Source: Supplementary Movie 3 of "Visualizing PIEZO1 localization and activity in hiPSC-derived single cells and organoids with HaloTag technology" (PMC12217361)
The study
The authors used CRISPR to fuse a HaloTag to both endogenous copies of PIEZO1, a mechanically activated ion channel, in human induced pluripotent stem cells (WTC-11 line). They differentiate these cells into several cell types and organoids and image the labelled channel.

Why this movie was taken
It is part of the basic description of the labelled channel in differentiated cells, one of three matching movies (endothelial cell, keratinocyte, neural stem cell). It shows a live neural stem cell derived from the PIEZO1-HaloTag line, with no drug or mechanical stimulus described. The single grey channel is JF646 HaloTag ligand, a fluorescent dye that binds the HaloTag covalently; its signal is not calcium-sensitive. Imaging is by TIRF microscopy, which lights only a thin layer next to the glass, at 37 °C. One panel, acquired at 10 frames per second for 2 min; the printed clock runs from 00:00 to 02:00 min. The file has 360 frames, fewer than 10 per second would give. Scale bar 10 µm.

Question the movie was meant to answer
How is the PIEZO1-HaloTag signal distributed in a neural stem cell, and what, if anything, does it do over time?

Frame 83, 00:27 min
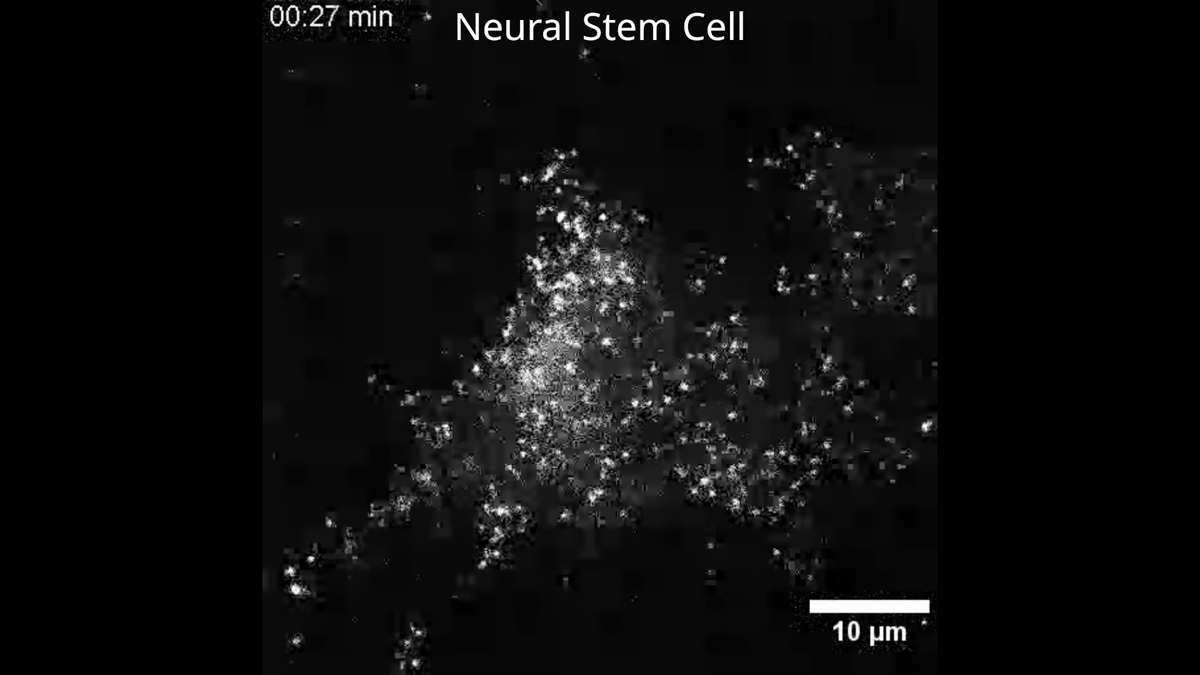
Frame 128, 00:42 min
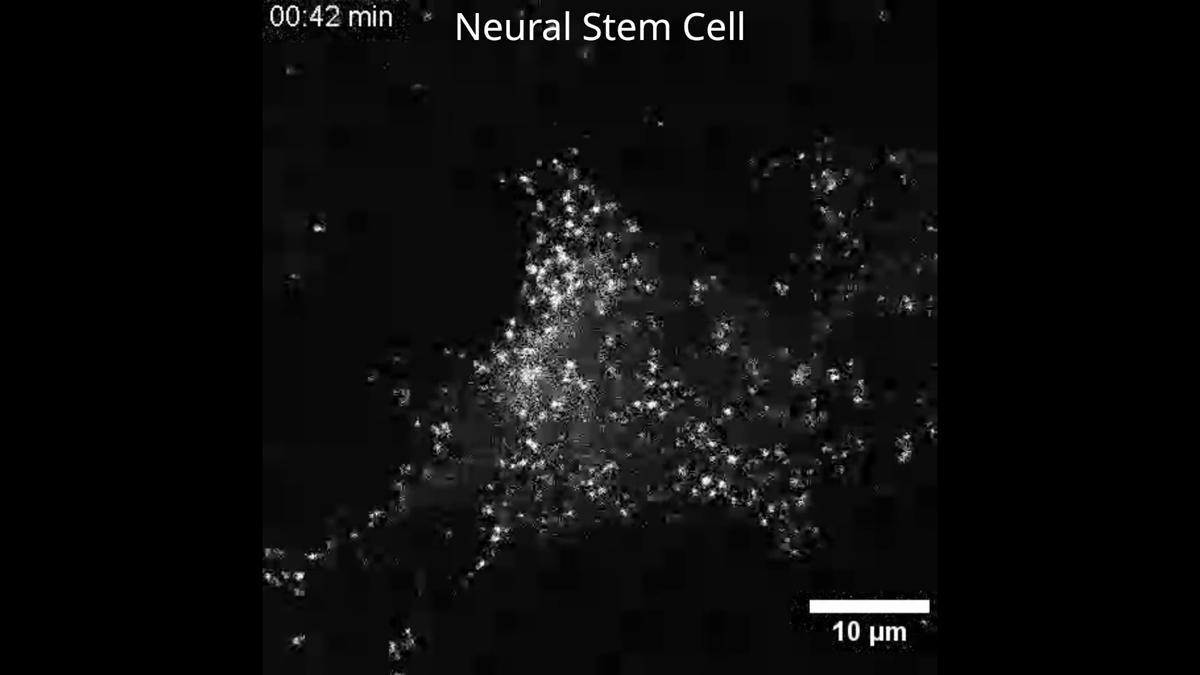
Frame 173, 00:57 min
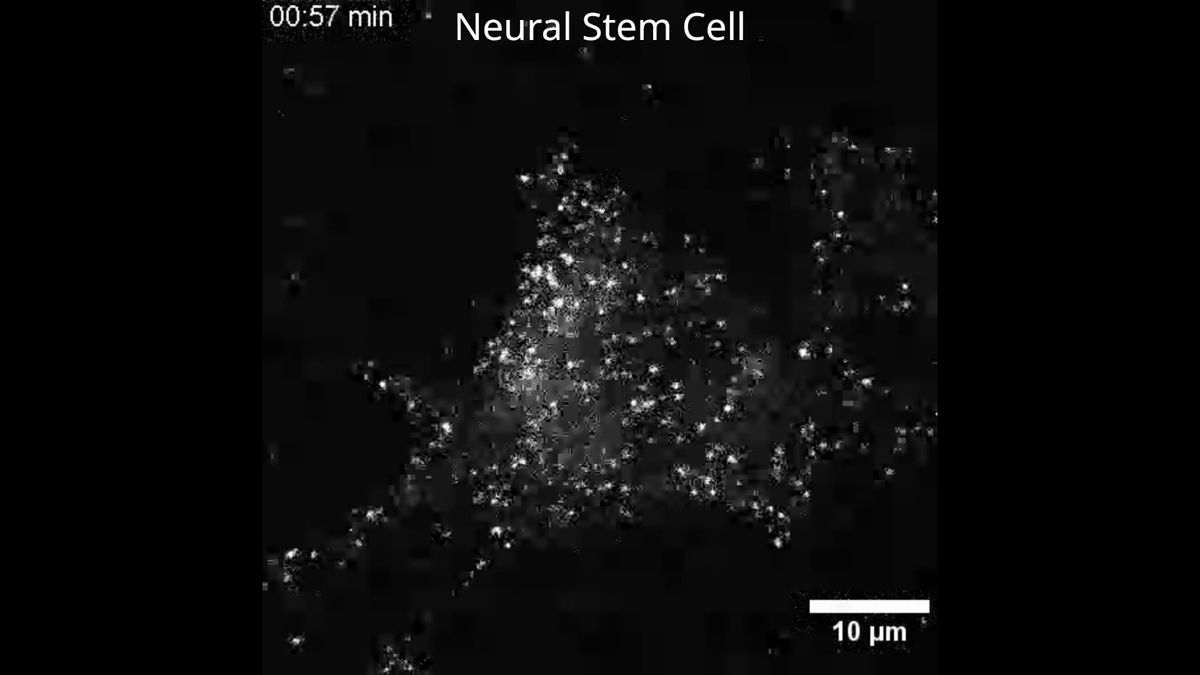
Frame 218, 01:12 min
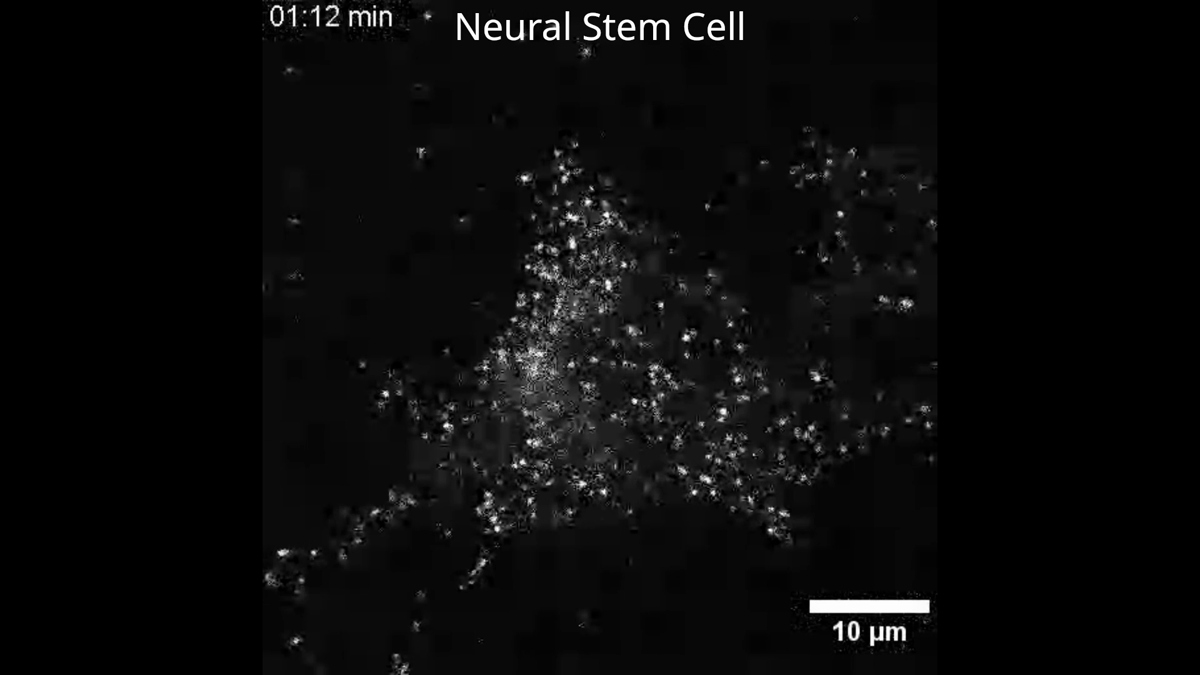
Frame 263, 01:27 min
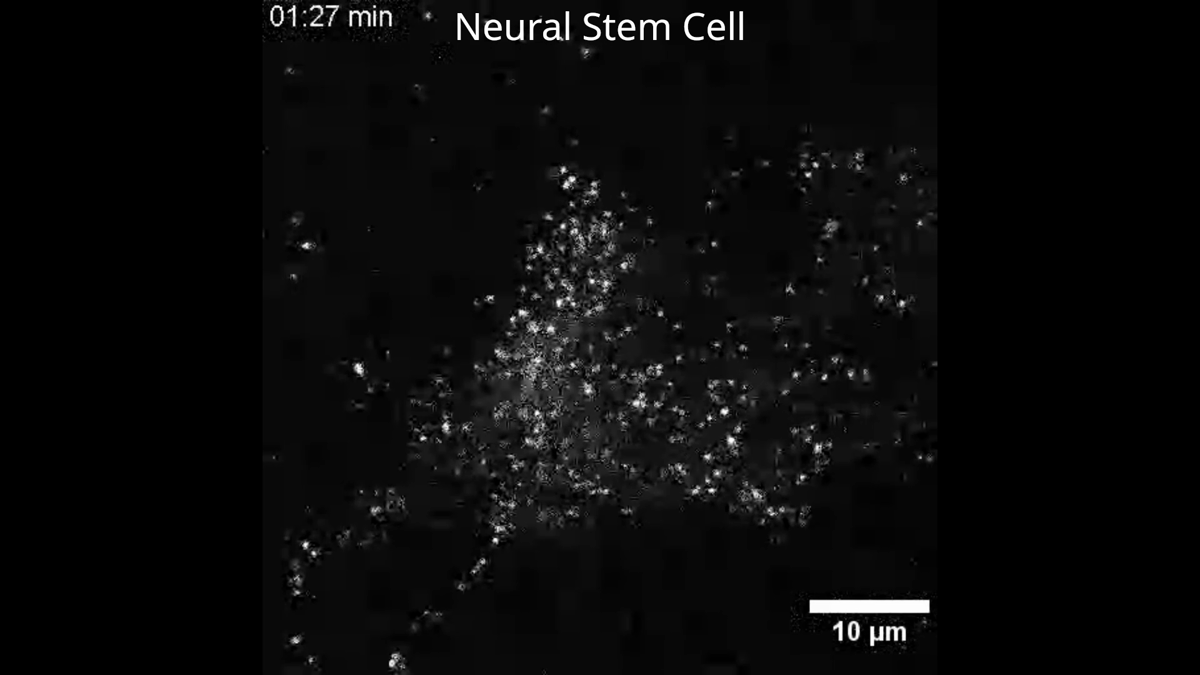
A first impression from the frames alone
A wandering PIEZO1 punctum stops at about 00:29 and stays within a few tenths of a micrometre for the remaining minute and a half. Frames: the bright punctum wanders over nearly 2 µm before about 00:29, then shows up at almost the same place in successive frames to 02:00. Inference: one channel or small cluster passes from a mobile to a held state in an unstimulated cell, so the two states may be interconvertible rather than separate populations. Knowledge: mobile and immobile PIEZO1 have been reported in other cells. A different punctum may have replaced the wanderer at a pre-existing site.

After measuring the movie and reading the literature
A wandering PIEZO1 spot stops and stays put
In one resting human neural stem cell, one bright PIEZO1-labelled spot roamed over almost 2 µm, stopped within about one second at a place where no bright spot had been sitting, and stayed there for the remaining 91 seconds; why it stopped was not tested.

Tests missing first: tracking in the raw 10 fps frames, a membrane or endosome marker, and a knockout control of this kind could not be run. The cause of the stop and the nature of the particle are therefore untested.

What is seen is one event, in one cell. A bright PIEZO1-HaloTag punctum roams the right part of the cell body, covering 1.9 µm between frames 57 and 87 in steps of about 0.34 µm every third of a second. Over frames 86-88 it stops, and it is found in all 273 remaining frames with steps of about 0.03 µm. Its one-frame mean squared displacement falls about fifty-fold. Spots stuck to the glass stay put, so drift is not involved.

The reader's own refutation was a swap with a spot already sitting there. The final site held a bright spot in 1 of 86 earlier frames and in every frame checked afterwards, and one bright candidate was within reach in 44 of 45 frames around the stop. Against this, a second spot appears about 1.5 µm away at frames 74 and 78-79 and the track jumps 0.85 µm at 81-82, so an earlier swap between two movers is possible. Frames 82-88, moving then stopping, are clean. Brightness is similar before and after, but the display is near saturation and one glass spot brightens by half, so this counts little.

The particle moves faster than the paper's average mobile NSC punctum (0.4-0.75 µm² at 1 s against about 0.1). Capture of a membrane cluster and docking of a PIEZO1-bearing vesicle both fit; "one channel" is not supported.

An automatic search gave mobile-to-held candidates in the main movie (6) and in the other three (5, 8, 6), above the chance hand-offs estimated for three of the four movies. Five were viewed, none in the keratinocyte. Candidates depend on threshold, one lies on bare glass, and the search missed the named spot. Held-to-mobile candidates (0, 1, 4, 7) were not viewed, so interconversion in both directions is not shown.

The paper describes mobile and immobile puncta, sorting each short track into one class; no passage read describes a change within a track. The nearest known result is gold-labelled Piezo1 in red cells, occasionally confined and free in one recording. What is left as new is one dated stop, lasting at least 91 s, of an endogenous punctum in a neural stem cell. The original recordings could yield capture and release rates.

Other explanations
1) Swap with another spot: for, a second spot about 1.5 µm away at frames 74 and 78-79 and the jump at 81-82; against, single candidate through 82-93 and site without bright spot in 85 of 86 earlier frames. About 10%.
2) Vesicle docking or recycling compartment: for, bright, faster than the paper's mean, no visible fading; against, undirected motion, which does not exclude it. About 40% (a reading of the particle, compatible with the stop).
3) Loose dye or debris within the footprint: for, one automated mobile-to-held candidate lies on bare glass in the migrating-NSC movie; against, the spot creeps about 0.6 µm while glass spots do not. But neighbouring held puncta do not share that creep, (702,424) moving the other way, so attachment to the cell is only inferred. No knockout movie of this kind opened. About 5%.
4) Stage, focus or compression artefact: glass spots fixed, other puncta keep moving. About 2%.
5) Chance slow spell of ordinary diffusion: a 50-fold MSD fall lasting 91 s. Below 2%.

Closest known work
Nearest: PMC9750178 (opened, passages): gold-labelled Piezo1 in red blood cells, 2-min recordings, mostly confined; 'occasionally' both confined and free diffusion in one recording. Same: one particle, two modes. Differs: red cell, 200-600 nm confinement, gold tag. Left as new: one dated stop lasting 91 s of an endogenous tagged punctum in a neural stem cell.
PMC12820997 (opened, passages): endogenous PIEZO1-tdTomato, mobile and immobile classes in mouse fibroblasts, endothelial cells and NSCs, one class per track; suggests immobility 'could stem from transient interactions'; cholesterol shifts the partitioning. No dated switch in the passages read.
PMC10769387 (opened, passages): preprint of the source, same two classes.
PMC6685976 (search result only): Piezo1 channels diffuse readily.

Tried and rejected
Tracking with a 7-8 px gate lost the mobile phase; replaced by a 14 px bright-spot gate. Site-occupancy list filled with scale-bar text. A check returned nothing; rerun as 22. Step-bleaching count impossible: 8-bit, near-saturated, compressed. Neighbour 'stop' at (732,458) dropped: it drifted and dimmed. 'No fading, hence many dyes' was dropped as firm evidence because a glass spot brightened by half. 'Attached to the cell because it creeps' weakened because neighbours do not share the creep. 'Exchange in four cells' dropped: no release was viewed. Not run: raw 10 fps tracking with change-point analysis, membrane or endosome marker, knockout control, keratinocyte null.

